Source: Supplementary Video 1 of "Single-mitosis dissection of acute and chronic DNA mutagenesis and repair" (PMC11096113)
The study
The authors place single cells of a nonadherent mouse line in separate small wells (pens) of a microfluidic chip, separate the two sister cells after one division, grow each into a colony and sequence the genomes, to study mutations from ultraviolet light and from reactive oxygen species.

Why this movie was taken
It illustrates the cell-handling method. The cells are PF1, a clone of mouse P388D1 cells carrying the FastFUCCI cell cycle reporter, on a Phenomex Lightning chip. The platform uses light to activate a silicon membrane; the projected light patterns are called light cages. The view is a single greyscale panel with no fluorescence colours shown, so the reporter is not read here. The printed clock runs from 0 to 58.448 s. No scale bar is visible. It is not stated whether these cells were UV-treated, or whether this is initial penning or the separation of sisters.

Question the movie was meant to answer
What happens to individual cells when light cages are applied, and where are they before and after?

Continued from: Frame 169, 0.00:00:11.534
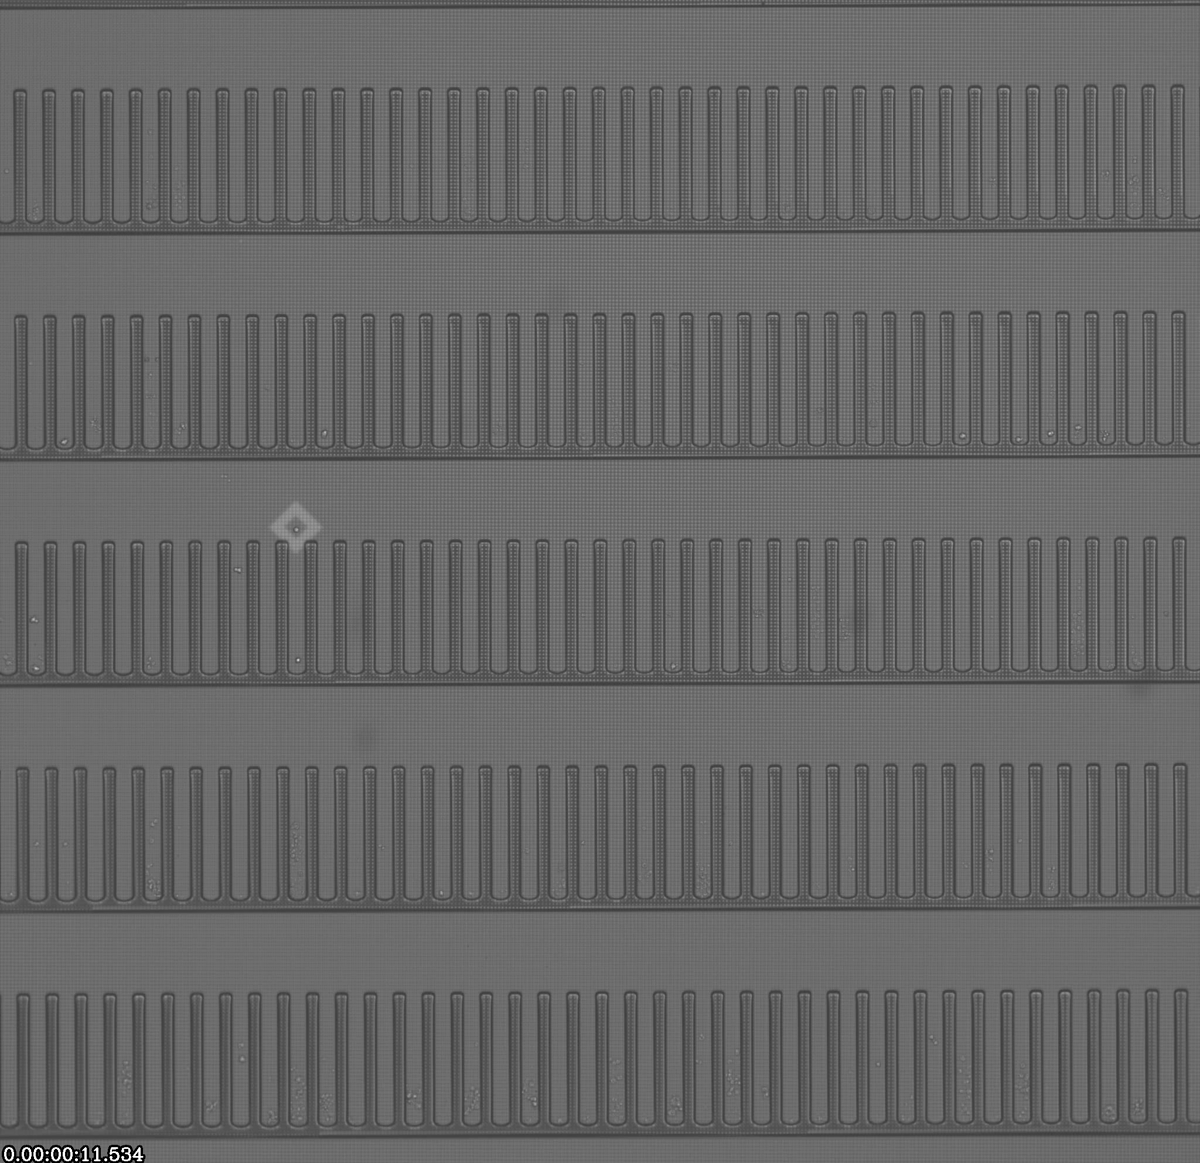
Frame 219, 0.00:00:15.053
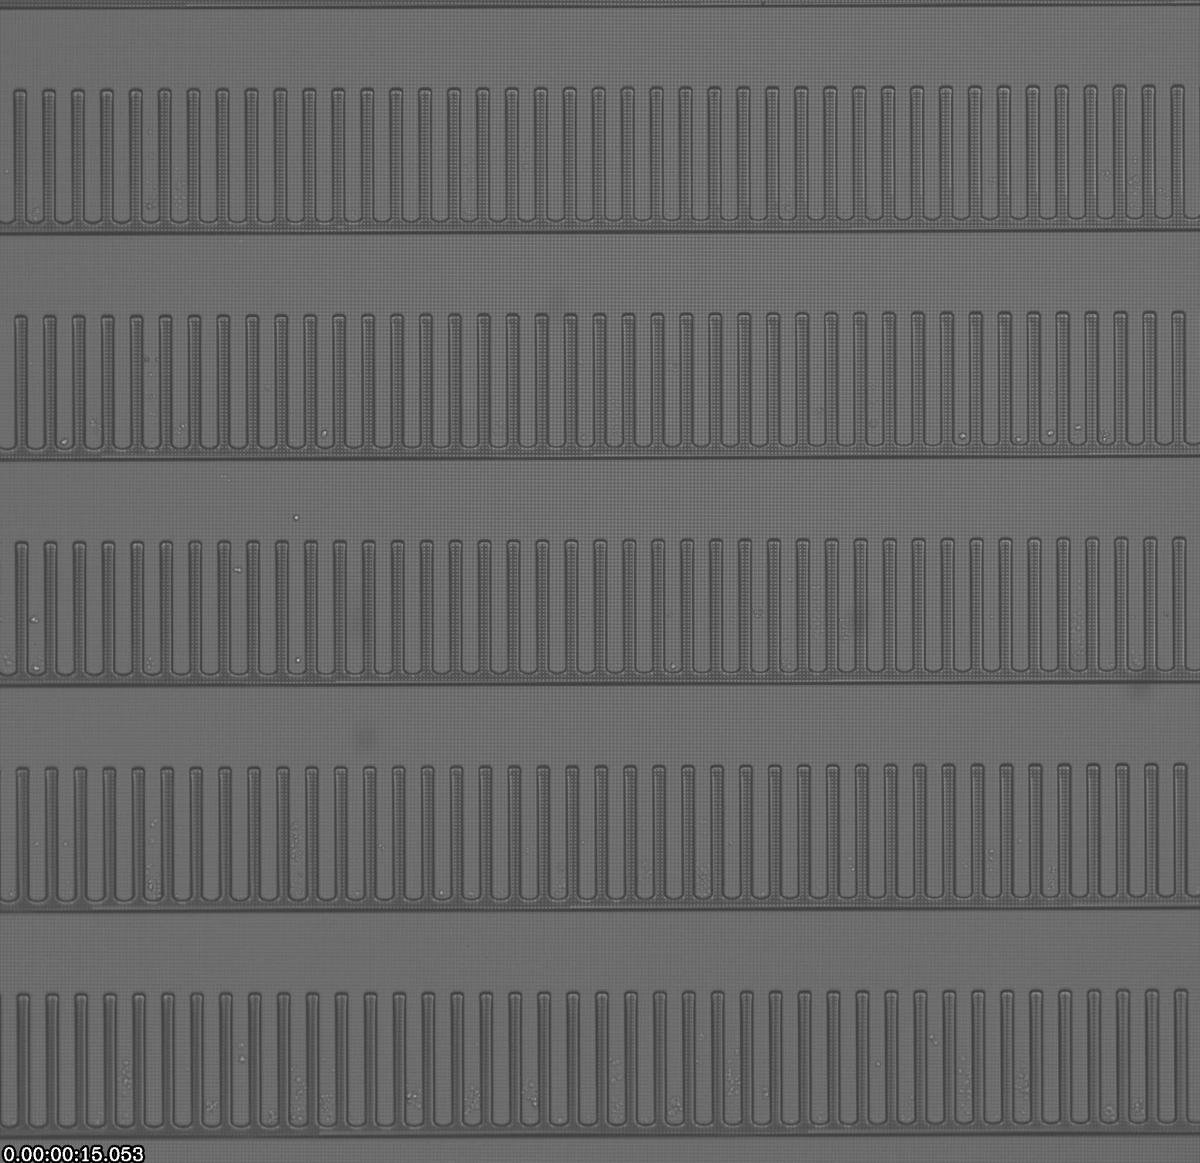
The PF1 cell has been carried clear of its pen and released in the channel. Its cage moved it outward by roughly another 9% of the pen's length at a steady creep, then switched off between about 14.9 and 15.1 s. The cell now sits a few diameters beyond the side walls. Because fluid drag dominates inertia at this scale, a cell should stop almost at once when the force ends, and no coasting or rebound is seen. It has been free for less than 0.2 s, however, in which the cage would have carried it only about a tenth of its diameter, so this is not yet a real test of how still the fluid is.

Its round outline remains visible without the cage, which supports the reading that the other cage was empty when it switched off. Roundness does not prove viability, however.

Its possible sister remains near the closed end, so the two are separated by just over a pen's length. The released cell is not yet isolated: no wall now confines it, and it would probably need re-caging or flow to move on.

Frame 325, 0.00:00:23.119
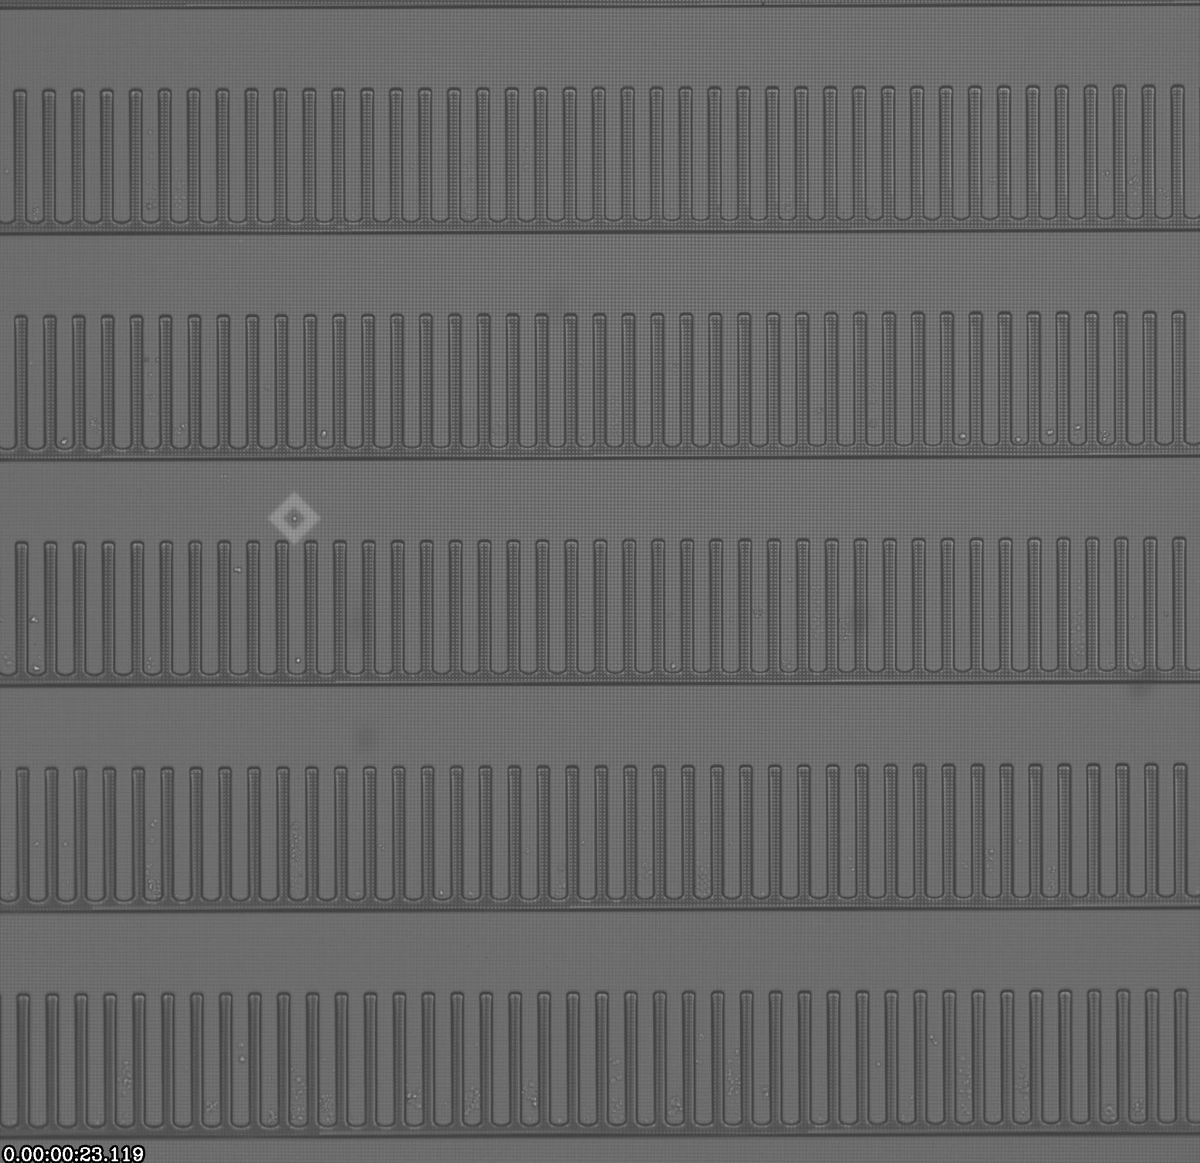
The released PF1 cell is trapped again, in the channel this time. It rested uncaged for about 8 s, then a new light cage, a diamond-shaped ring, appeared around it between about 23.0 and 23.1 s. While free, the cell stayed just outside its original pen, drifting slowly along the channel by about a quarter of its own diameter, at roughly a fifteenth of its caged speed. A few small particles elsewhere in the same channel also creep that way, so a very weak residual flow is the likeliest cause. This longer test shows that the fluid is nearly still and that the cell did not travel without its cage.

The new cage is centred on the cell where it had drifted, rather than where it was released, which suggests that the system located it again during the pause. The cell shows no jump, so repulsion from the lit walls is probably roughly balanced there. Transport has not visibly resumed, and its destination isn't yet clear. Its possible sister remains near the closed end of the original pen, and other penned cells also stay put.

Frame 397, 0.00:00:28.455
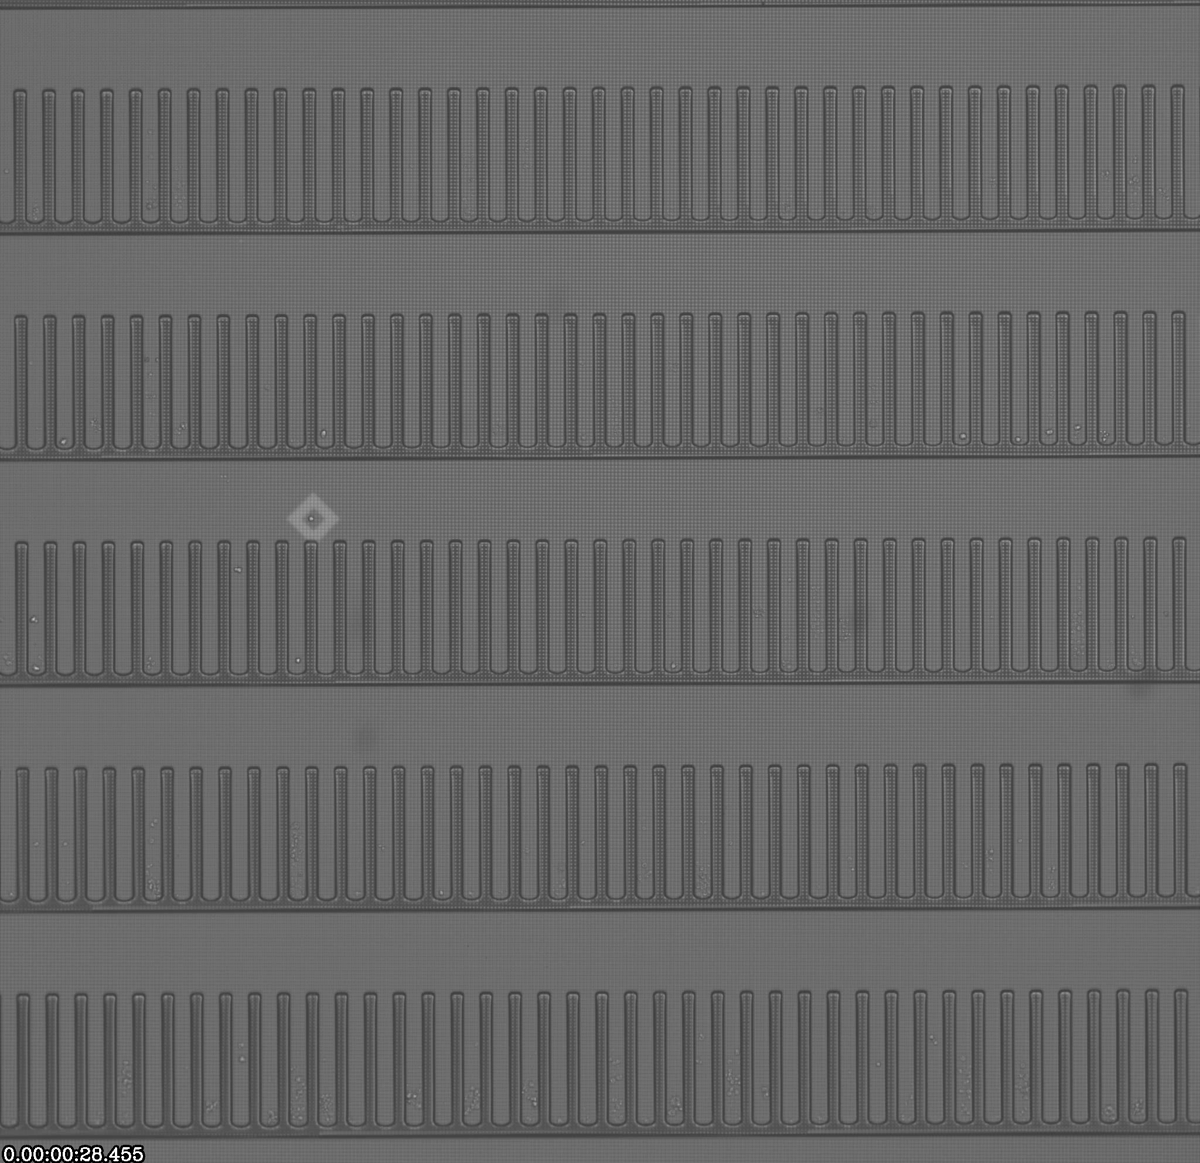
The PF1 cell is on the move again, now carried along the channel, parallel to the row of pen mouths. Over 5.3 s it starts slowly, then travels steadily, covering just over half the spacing between pens, and comes level with the wall dividing its original pen from the next. Once under way its speed matches that of the outward trip, so the cell follows a roughly right-angled change of direction without being left behind.

When the cage first moves, the cell falls back from the centre over about a second, then holds a steady position slightly behind it along the new direction. That fits repulsion from the trailing wall growing until it balances fluid drag. Flow alone is an unlikely cause, because while uncaged the cell barely shifted along this axis, and in the opposite direction.

The sideways route suggests delivery to another pen; the nearest pens ahead look empty, but the cell has not turned toward any of them. Its possible sister stays near the closed end of the original pen, so the pair are still being parted by moving only one cell.

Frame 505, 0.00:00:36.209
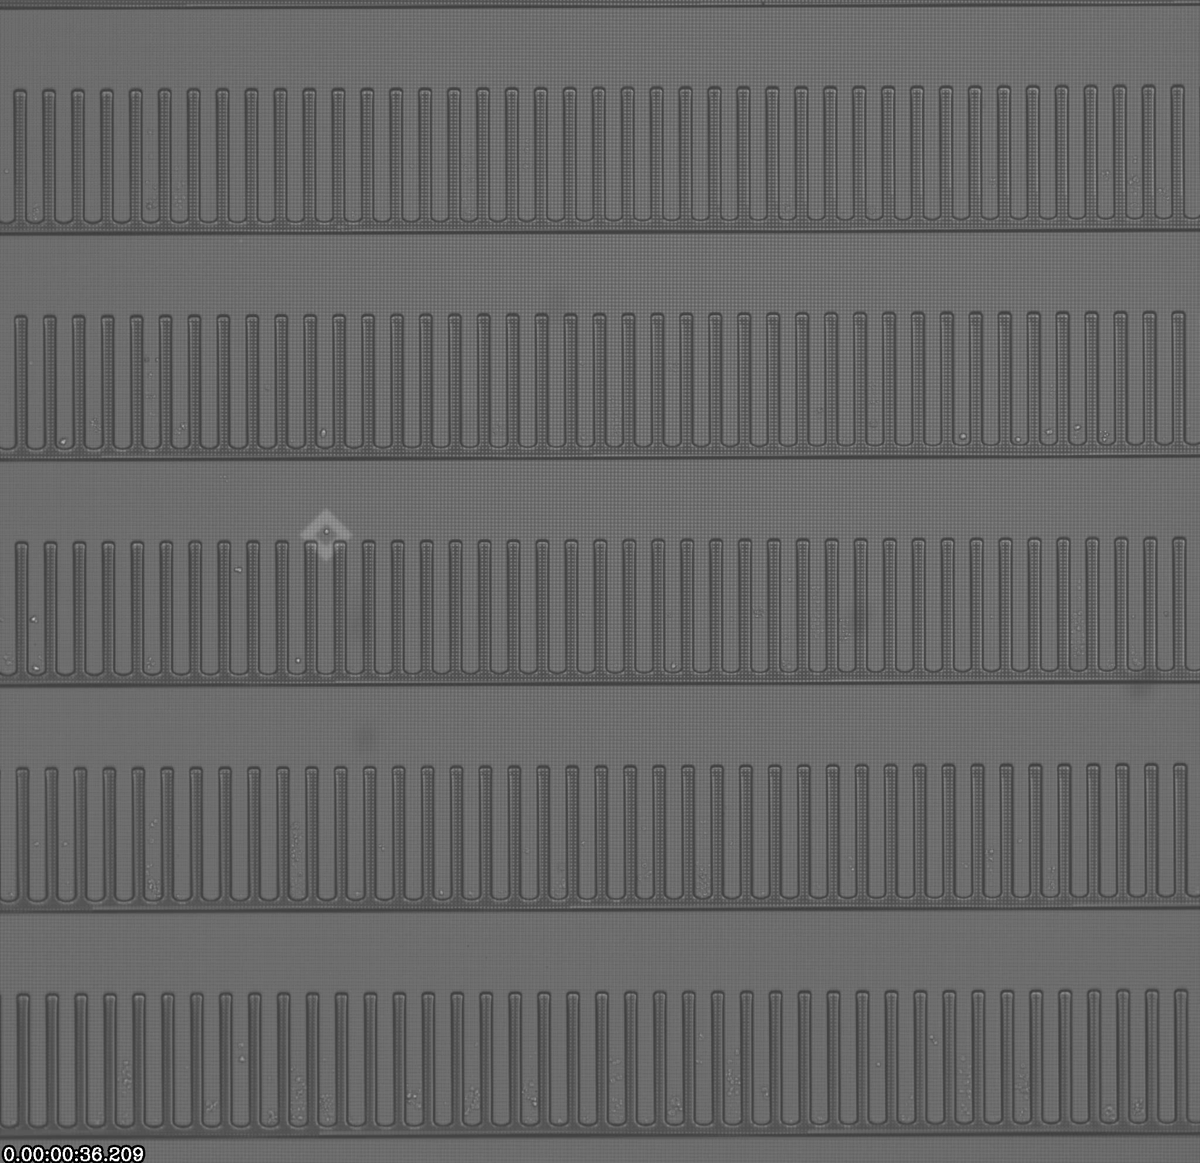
The PF1 cell is now being delivered to a new pen, the one directly beside its original. It travels along the channel for another half pen spacing. Its cage lines up with that mouth at about 32 s and turns inward, and the cell cuts the corner, coming into line about a second later. It then creeps inward, covering about a tenth of a pen length. It is still in the channel, just short of the side-wall ends, while the leading corner of its cage already reaches between them.

The cell again rides slightly behind the cage's centre, now on the channel side, so its lag has followed each change of direction. Steady flow would push it one way regardless, so this strengthens the case for repulsion from the trailing wall.

The destination looks empty, and the possible sister stays near the closed end of the original pen. If they are sisters, one shared wall would separate the two colonies, and the first cell's genome could be compared with its neighbour's. Entry itself has yet to be seen.

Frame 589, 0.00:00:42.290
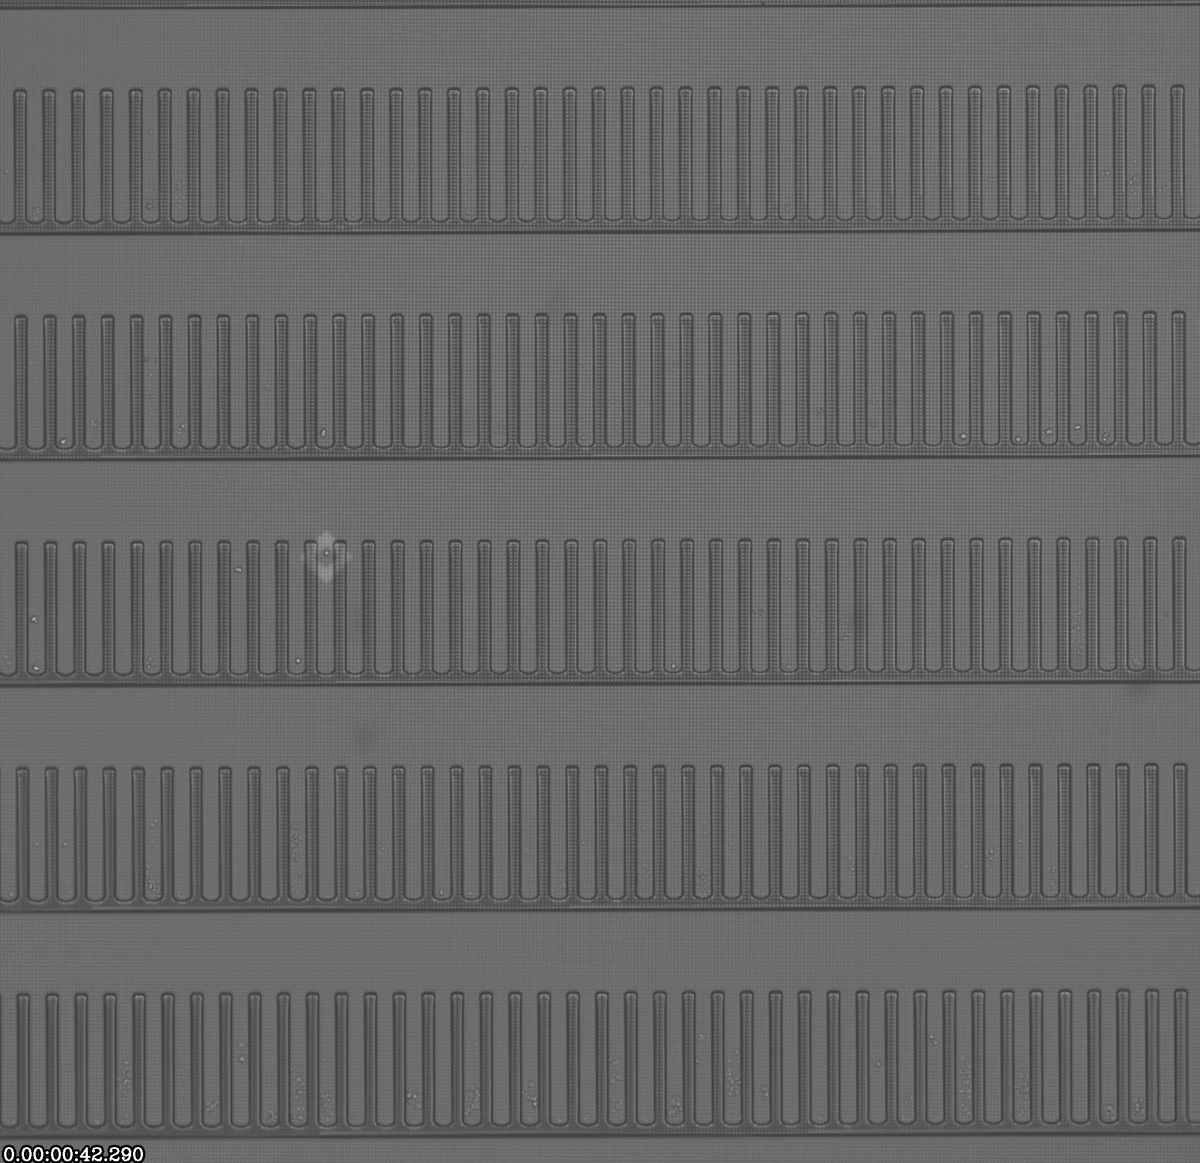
The PF1 cell has entered its new pen. It crossed the mouth at about 38-39 s and now lies roughly a tenth of a pen length inside. Its total advance of about 16% of the pen's length in 6.1 s matches its earlier pace, with no visible catch at the entrance, so repulsion from the trailing wall still seems to overcome drag and any weak surface contact. The cell remains slightly on the channel side of the cage's centre and shows no visible fragmentation.

Entry matters because pen walls now separate it from its possible sister, which remains near the closed end next door. In pens like these, channel flow barely penetrates while nutrients and waste exchange by diffusion, so a colony can be fed without being washed out. The cell is probably still too shallow for secure shelter, and its cage remains on. Neither kinship nor the ability to found a colony has been shown.

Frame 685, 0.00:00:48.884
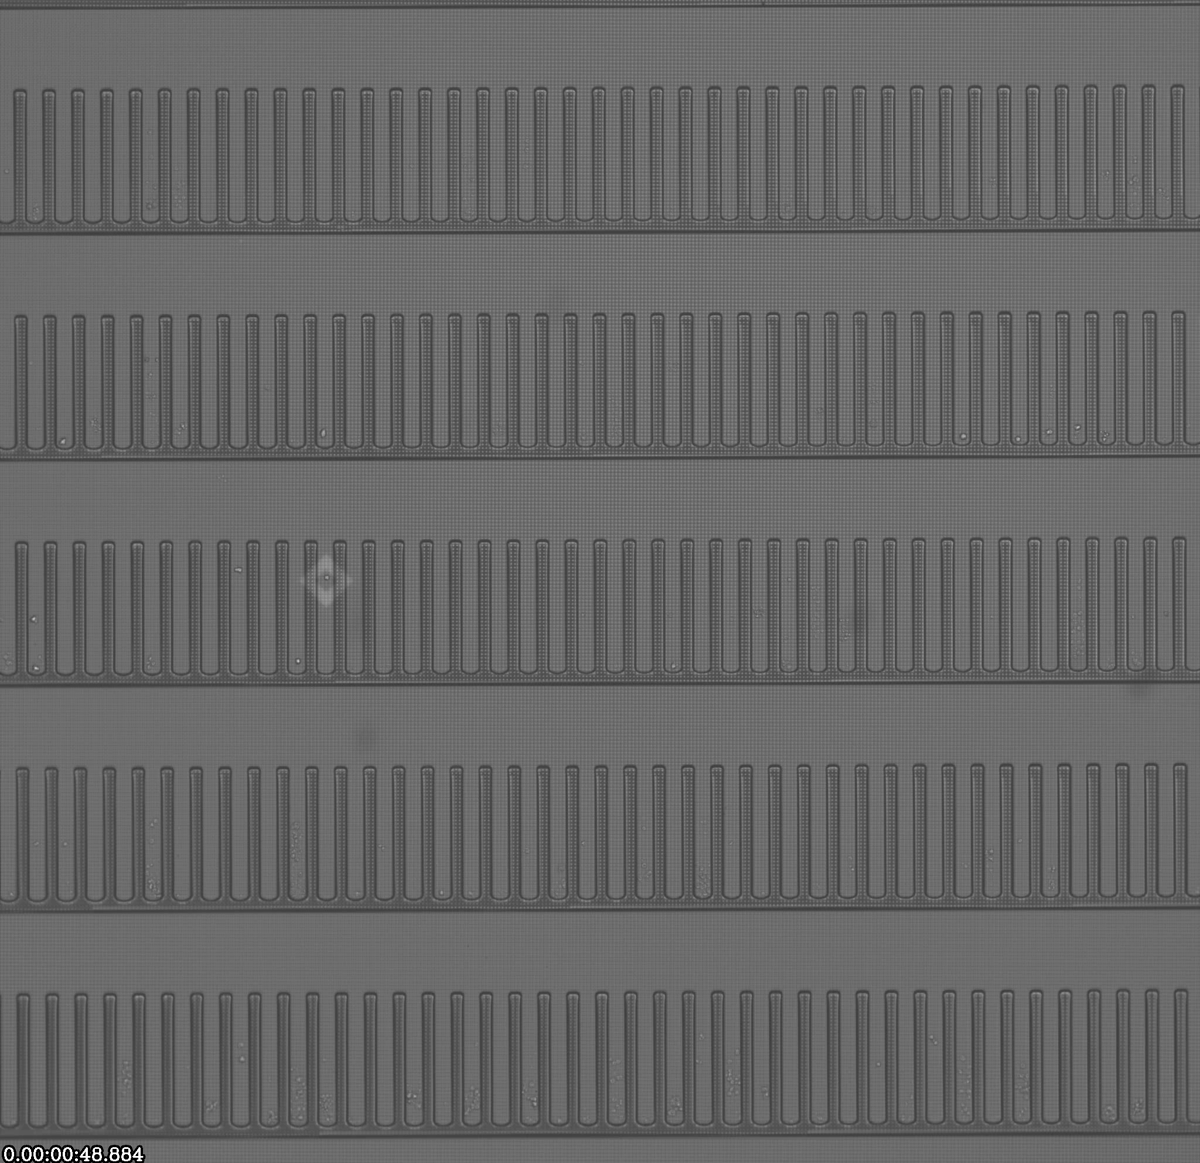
The PF1 cell is being driven deeper into its new pen, toward a position where channel flow would be less likely to disturb it. It advances steadily by about another 18% of the pen's length in 6.6 s and now lies more than a quarter of the way in. With no visible stall or sideways jump, weak adhesion and wall contact still seem unable to resist the cage's push.

An uncaged elongated body at similar depth three pens away, a misshapen cell, touching pair or small clump, stays put, which argues against a general inward flow or stage drift. The cage is wider than the pen, so its side corners fall over both neighbouring pens. A cell beside them might feel the field too, because the light pattern, unlike the cell, is not stopped by the walls. The possible sister near the closed end next door is well beyond that reach and does not visibly move.

The cage is still on, so whether the cell stays here after release remains untested.

